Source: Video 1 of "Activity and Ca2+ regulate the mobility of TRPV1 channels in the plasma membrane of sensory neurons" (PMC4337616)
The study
The authors use optical recording of calcium entry through TRPV1, a calcium-permeable channel opened by capsaicin, to study the activity and movement of these channels in isolated mouse dorsal root ganglion neurons and in cell lines.

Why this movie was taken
It is part of the basic description of calcium signals from native TRPV1 in a dorsal root ganglion cell given 100 nM capsaicin; imaging began with capsaicin perfusion. The cell is whole-cell voltage clamped at -40 mV and loaded by pipette with the calcium dye Fluo-4 (greyscale, brighter when calcium rises) and the non-fluorescent chelator EGTA; bath calcium is 2 mM. TIRF microscopy shows only about 100 nm next to the coverslip. Left: the cell, with a white circle at the measured site, a grey outline (not explained, probably the cell edge) and a printed clock. Right: fluorescence recording (ΔF/F0) against time, fully drawn throughout; a blue vertical line appears to mark the current time. 332 frames, 0.00 to 10.03 s, about 33 per second. Scale bar 5 µm.

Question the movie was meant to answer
How does calcium fluorescence near the membrane behave over time and space during capsaicin application, in the circled site and elsewhere in the cell?

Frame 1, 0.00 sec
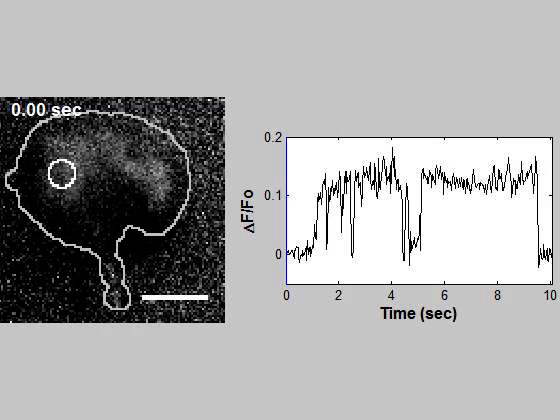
This is an isolated mouse dorsal root ganglion neuron, and the capsaicin test suggests it is one of the nociceptors that detect heat and irritants through TRPV1. Each TRPV1 channel is a tetramer with a cation pore. Capsaicin crosses into the membrane, binds among the transmembrane helices and favours opening. With 2 mM calcium outside, very little free calcium inside and the voltage clamped at -40 mV, any open pore should pass calcium inward. Fluo-4 brightens as it binds that calcium, and EGTA captures much of what diffuses away, so the signal should stay close to its source. The clamp also prevents the neuron from firing and opening its voltage-gated calcium channels in response to depolarization. The experiment can therefore ask where and when calcium enters, perhaps down to single channels.

At the start of perfusion the neuron appears to be at rest. No compact bright spot stands out in the circled site, and the trace there begins near zero. The broad, dim glow across the cell body, strongest on the side opposite the circle, is probably resting dye where membrane lies closest to the glass. The dark region toward the narrow process may simply be out of TIRF range, so darkness there does not show that channels are absent.

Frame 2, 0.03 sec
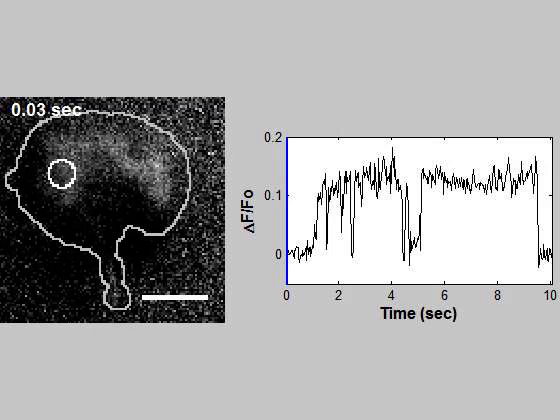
The neuron still looks at rest, with no calcium entry at the circled site that stands out from noise. Over this single 30 ms step no compact bright spot forms there, and the trace stays near zero. TRPV1 pores open and close within milliseconds, so an opening that lasted through the frame could have shown up. The lack of one probably means that little capsaicin has reached the channels here, or that those with capsaicin bound have not yet opened. The frames cannot tell these apart.

The diffuse glow across the upper cell body and the far side looks slightly brighter, but it keeps its broad pattern and has no point source. One frame cannot separate this from flicker in a dim signal, so I would not read it as calcium entering. This quiet period gives the baseline for judging later rises.

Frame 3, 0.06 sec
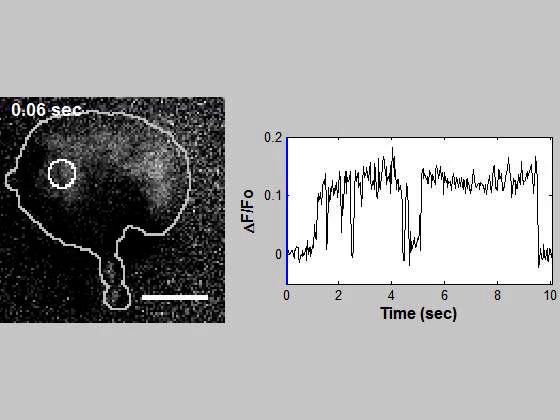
The neuron shows no clear calcium entry in this 30 ms step. The circled site has no compact bright spot and its trace stays near zero, so the channels there are probably still closed or opening too briefly to detect.

The glow on the side of the cell body away from the circle looks a little stronger, while the band across the upper body is more even. Both stay broad and change about as much as they did between the earlier frames. Calcium entering through one open pore, with EGTA capturing what spreads, should instead make a small spot that is brightest at the channel and fades over roughly a micron. A slight, diffuse rise from many scattered openings cannot be excluded.

The narrow process shows faint, patchy signal along its length, so part of its membrane probably lies within TIRF range, unlike the dark part of the cell body beside it.

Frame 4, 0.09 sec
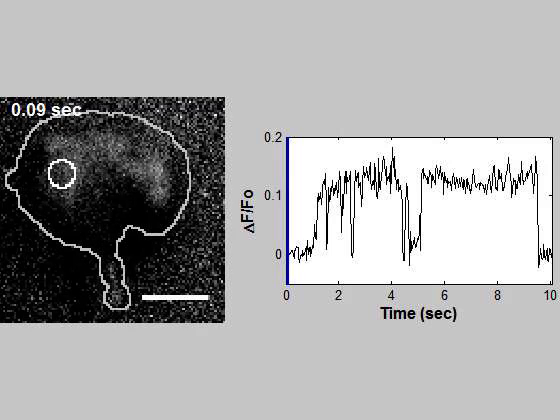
The neuron remains at rest, with no detectable calcium entry at the circled site, where no compact spot forms and the trace stays near zero. The glow on the far side of the cell body has fallen back slightly, so the small rise noted a frame ago did not last. That favours flicker in resting dye over a growing calcium load: if capsaicin were recruiting more and more channels there, the signal should hold or climb. A few brief openings are still possible, because millimolar EGTA (its concentration is not given here) would typically bind entering calcium within milliseconds, letting Fluo-4 dim again before the next frame.

The process keeps its faint, patchy signal, which modestly supports the idea that some of its membrane lies within TIRF range. The neuron is probably still waiting for enough capsaicin to reach and open its TRPV1 channels.

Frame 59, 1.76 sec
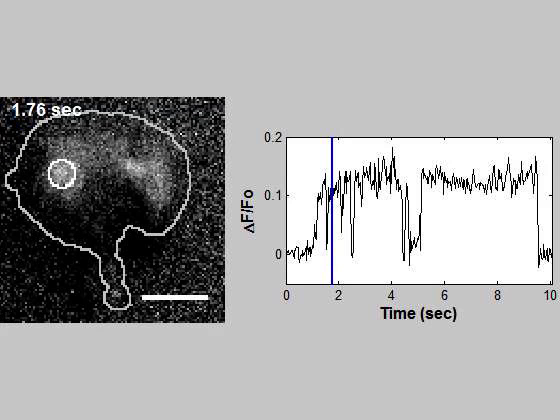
The neuron now has at least two separate places where TRPV1 is probably passing calcium, and the circled one was not the first. At the inner edge of the far side, a compact spot began blinking at about 0.4 s and has lit again many times since, usually for one to a few frames, most recently just now. Repeated on-off switching at one place is what a gating channel should produce.

The circled site followed. Its trace stayed near baseline for about a second, made a small brief step at about 1.03 s, reached about 0.10 by 1.15 s and about 0.13 by 1.45 s, fell almost to zero near 1.5 s and recovered. The glow there is about 2 µm across, brightest near its centre. The dip and return suggest a source that shuts and reopens as a unit, probably one channel or very few. The smaller early steps could be openings shorter than a frame, or more than one channel. The quick fall shows that this signal follows ongoing influx, with calcium cleared by diffusion and EGTA. The delay fits capsaicin arriving and binding, and the different start times suggest that channels respond one by one.

The broad far-side glow pulses about every third frame, as it has from the start and as the background outside the cell also does, so that pulsing is probably illumination and not calcium.

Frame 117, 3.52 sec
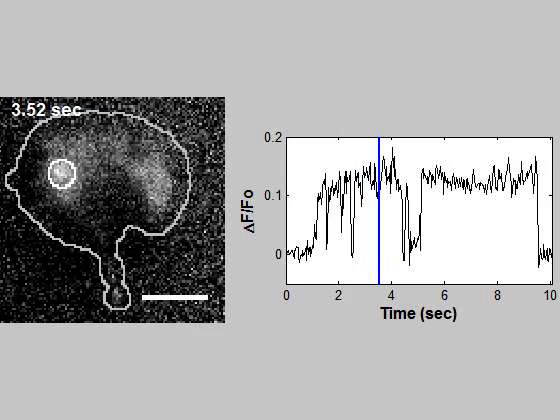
TRPV1 at the circled site is still passing calcium, and it has closed and reopened since the last note. The trace dipped partway near 2.1 s, fell to baseline for about a tenth of a second near 2.5 s, then returned to roughly 0.12-0.15. Each full recovery comes back to a similar, slightly rising level, which supports one channel or a very small group gating together. Capsaicin is presumably still present, so these closures are probably ordinary gating. The centre of the glow has stayed within about 0.3 µm, so the source has not visibly travelled, and nearly two seconds of influx have not visibly desensitized it.

The site at the inner edge of the far side kept blinking through most of this interval, with openings lasting up to about 0.3 s, the longest from 3.0 to 3.3 s. It then went quiet. Its openings and closures do not follow those of the circled site, so the two are probably separate channels gating independently.

The membrane around both sites has also brightened slowly. Inside the circle, the glow during the 2.5 s closure was above its starting level although the trace returned to zero, so the trace was probably corrected for a drifting baseline. The slow rise could be calcium building up or dye still entering from the pipette.

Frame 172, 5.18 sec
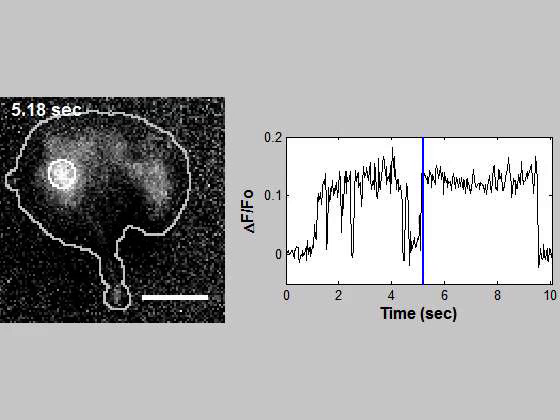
TRPV1 at the circled site has just reopened after its longest closure so far, about 0.45 s, and while it was shut calcium was entering right beside it. The trace peaked near 0.18 at about 4.0 s, fell to baseline around 4.4 s, recovered briefly to about 0.12, closed again at 4.6 s and jumped to about 0.14 just before 5.1 s. During the pause, from about 4.8 s, a compact spot grew at the edge of the circle on the side toward the process, roughly 0.7 µm from its centre, and it flashed strongly just before the reopening. It probably lifted the trace to 0.01-0.03 and caused its single-frame step to 0.07.

A second channel close by is the simplest reading, because for one frame both places were bright, and then the glow settled in the original centre. A single channel moving out and back within a few frames is less likely but cannot be excluded. The abrupt return of the original site to a similar level argues against lasting desensitization. Its pause could be a long-lived closed state, capsaicin unbinding and rebinding, or a short calcium-dependent inactivation.

The site at the inner edge of the far side opened once more at about 4.2 s, for two or three frames, and has been quiet since.

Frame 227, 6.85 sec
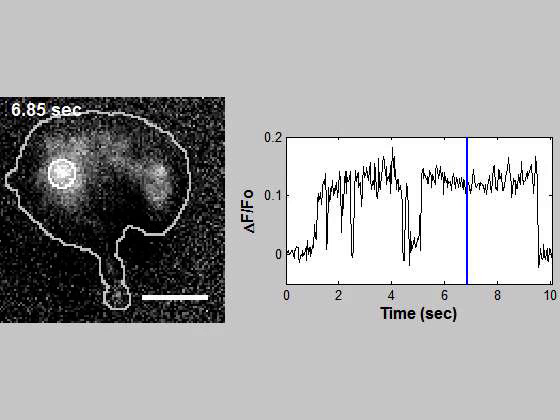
TRPV1 at the circled site has kept passing calcium for about 1.8 s without a closure long enough to return the trace to baseline. That matches the run from about 2.55 to 4.35 s in length, but it is steadier, without the partial dips seen then. The bright core is still centred in the circle, so the source has not visibly moved. With the voltage held fixed, a steady level probably means the channel is open for most of each frame. The steadier run could be a change in gating mode or chance. The slight sag from about 0.14 to 0.12 could be bleaching, more unresolved closures or the baseline correction, and is too small to show desensitization.

A new site has come on at the process-facing end of the far side. A compact spot lit there for about three frames near 5.4 s, for two near 6.4 s, and for a single frame at 6.79 s, while the circled site held steady. Repeated flashes at one place make a separately gating channel likely, with EGTA and diffusion clearing the calcium quickly. Meanwhile the older site at the inner edge of the far side stays silent. The membrane around the circle is brighter than at the start but has barely risen since 5.5 s, so the new entry remains local.

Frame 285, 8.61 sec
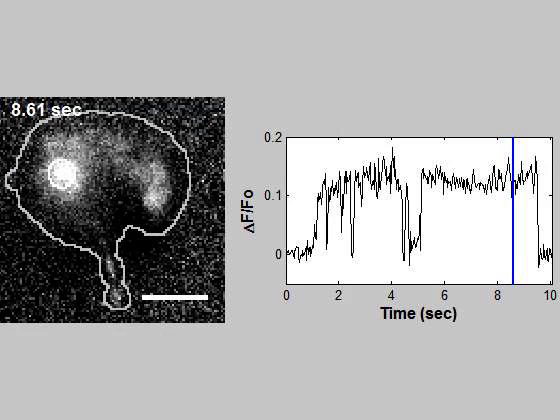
A second site is now passing calcium for long stretches alongside the circled one. TRPV1 at the process-facing end of the far side went from single flashes to sustained activity: it opened repeatedly from about 7.0 s, stayed bright for about 0.4 s from 7.55 to 7.94 s, shut, and reopened in short bursts from 8.42 s up to this moment. It rises and falls by similar steps within a frame or two, as one channel or a few would, and out of step with the circled site, which supports independent gating.

The circled site has now passed calcium for about 3.5 s without a full closure, its trace wavering between about 0.10 and 0.17. The peak near 8.4 s coincided with extra brightness about 1.2 µm from the circle's centre, just outside it on the side toward the far site, so a neighbouring channel probably added to that peak. The core has stayed centred otherwise. It spills past the circle partly because the surrounding membrane has kept brightening and the core is reaching the top of the display range. No progressive desensitization shows, perhaps because EGTA limits calcium near the channel.

A thin streak in the shaft of the process has just become brighter than at any earlier time, possibly the start of entry there.

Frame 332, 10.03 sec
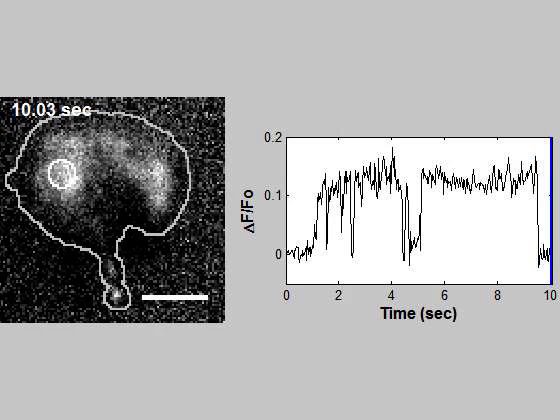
TRPV1 at the circled site has closed, ending about 4.4 s of nearly continuous calcium entry, but other sites in the neuron stayed active after it. The trace fell from its usual open level to baseline near 9.5 s within a few frames and stayed there. An abrupt drop with no gradual decline before it fits one channel or a tightly coupled few shutting; desensitization of many independent channels would more likely look graded. It could be a long closed state, capsaicin unbinding or the onset of desensitization, and the movie ends before these can be told apart.

After this closure, a spot just outside the circle, about 1.2-1.6 µm from its centre toward the far side, flashed for one or two frames several times between 9.55 and 9.85 s, strongest at 9.73 s. The process-facing site opened for about 0.3 s, from 9.58 to 9.88 s, then shut. These openings during the circled site's silence show that capsaicin was still acting.

The shaft of the process flashed as a streak at 8.67 s and repeatedly from about 9.3 s, and its tip is brighter than before, so calcium probably enters there too; in so narrow a process it would spread along the length. Although the trace reads zero, the closed site is clearly brighter than at the start, so accumulated calcium or added dye remains possible.

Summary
Capsaicin probably opens TRPV1 at several separate places in this clamped sensory neuron, and calcium entering at each brightens Fluo-4 nearby while EGTA limits its spread. A site at the inner edge of the far side blinked first, from about 0.4 to 3.3 s and once near 4.2 s. The circled site was quiet for about 1 s, then passed calcium in steps from about 1.1 s. It closed briefly near 1.5, 2.5 and 4.4 s, dimmed partway near 2.1 s, and was shut from about 4.6 to 5.1 s. It then stayed active until about 9.5 s, when it shut abruptly until the end. A third site, at the process-facing end of the far side, flashed from 5.4 s, was open for much of 7.0-7.9 s, and reopened at 8.4-8.6 and 9.6-9.9 s.

Membrane around these sites brightened slowly throughout. Inside the circle, the glow after the last closure is clearly higher than at the start, yet the trace returns to zero, so the trace was probably corrected for a drifting baseline. Its zero cannot exclude calcium build-up or bleaching.

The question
The movie answers it well for the circled site and partly for the rest of the cell. Fluorescence at the circle switches between ΔF/F0 near zero and about 0.10-0.15 within a few frames, from a source whose centre stays within about 0.3 µm in the parts that could be fitted. Repeated returns to a similar level suggest one channel or a tightly coupled few, without proving it. Uniform event size is one of several criteria needed for a single-channel claim [PMC3974850]. Elsewhere, the inner-edge and process-facing sites switch on and off independently of it, and the process lights up late. No traces or currents are shown for these, so calling them TRPV1 openings is likely but not proven. The fast pulsing of the far side, about every third frame, is also present in the background outside the cell and is probably illumination.

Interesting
1. Calcium also entered right beside the circled site: about 0.7 µm from its centre just before 5.1 s, about 1.2 µm near 8.4 s, and 1.2-1.6 µm after 9.5 s. This could be several neighbouring channels or one that moves. TRPV1 has been described as freely diffusing in other cells [PMC6399350]. The spots are clear, their identity is not. Tagging the channels and tracking them during calcium entry would separate these.

2. The slow, broad rise could be dye still entering from the pipette, or calcium accumulating from many openings. The rise is fairly certain, its cause is not. Imaging without capsaicin, or with a calcium-insensitive dye alongside Fluo-4, would help.

3. Sites differ in timing: one falls silent as another becomes active, and the circled site went from frequent closures to one long run. Chance, gating modes or uneven capsaicin arrival could explain this. Confidence is low with so few sites. Dwell times from many sites at steady capsaicin, with simultaneous current recording, would test it.

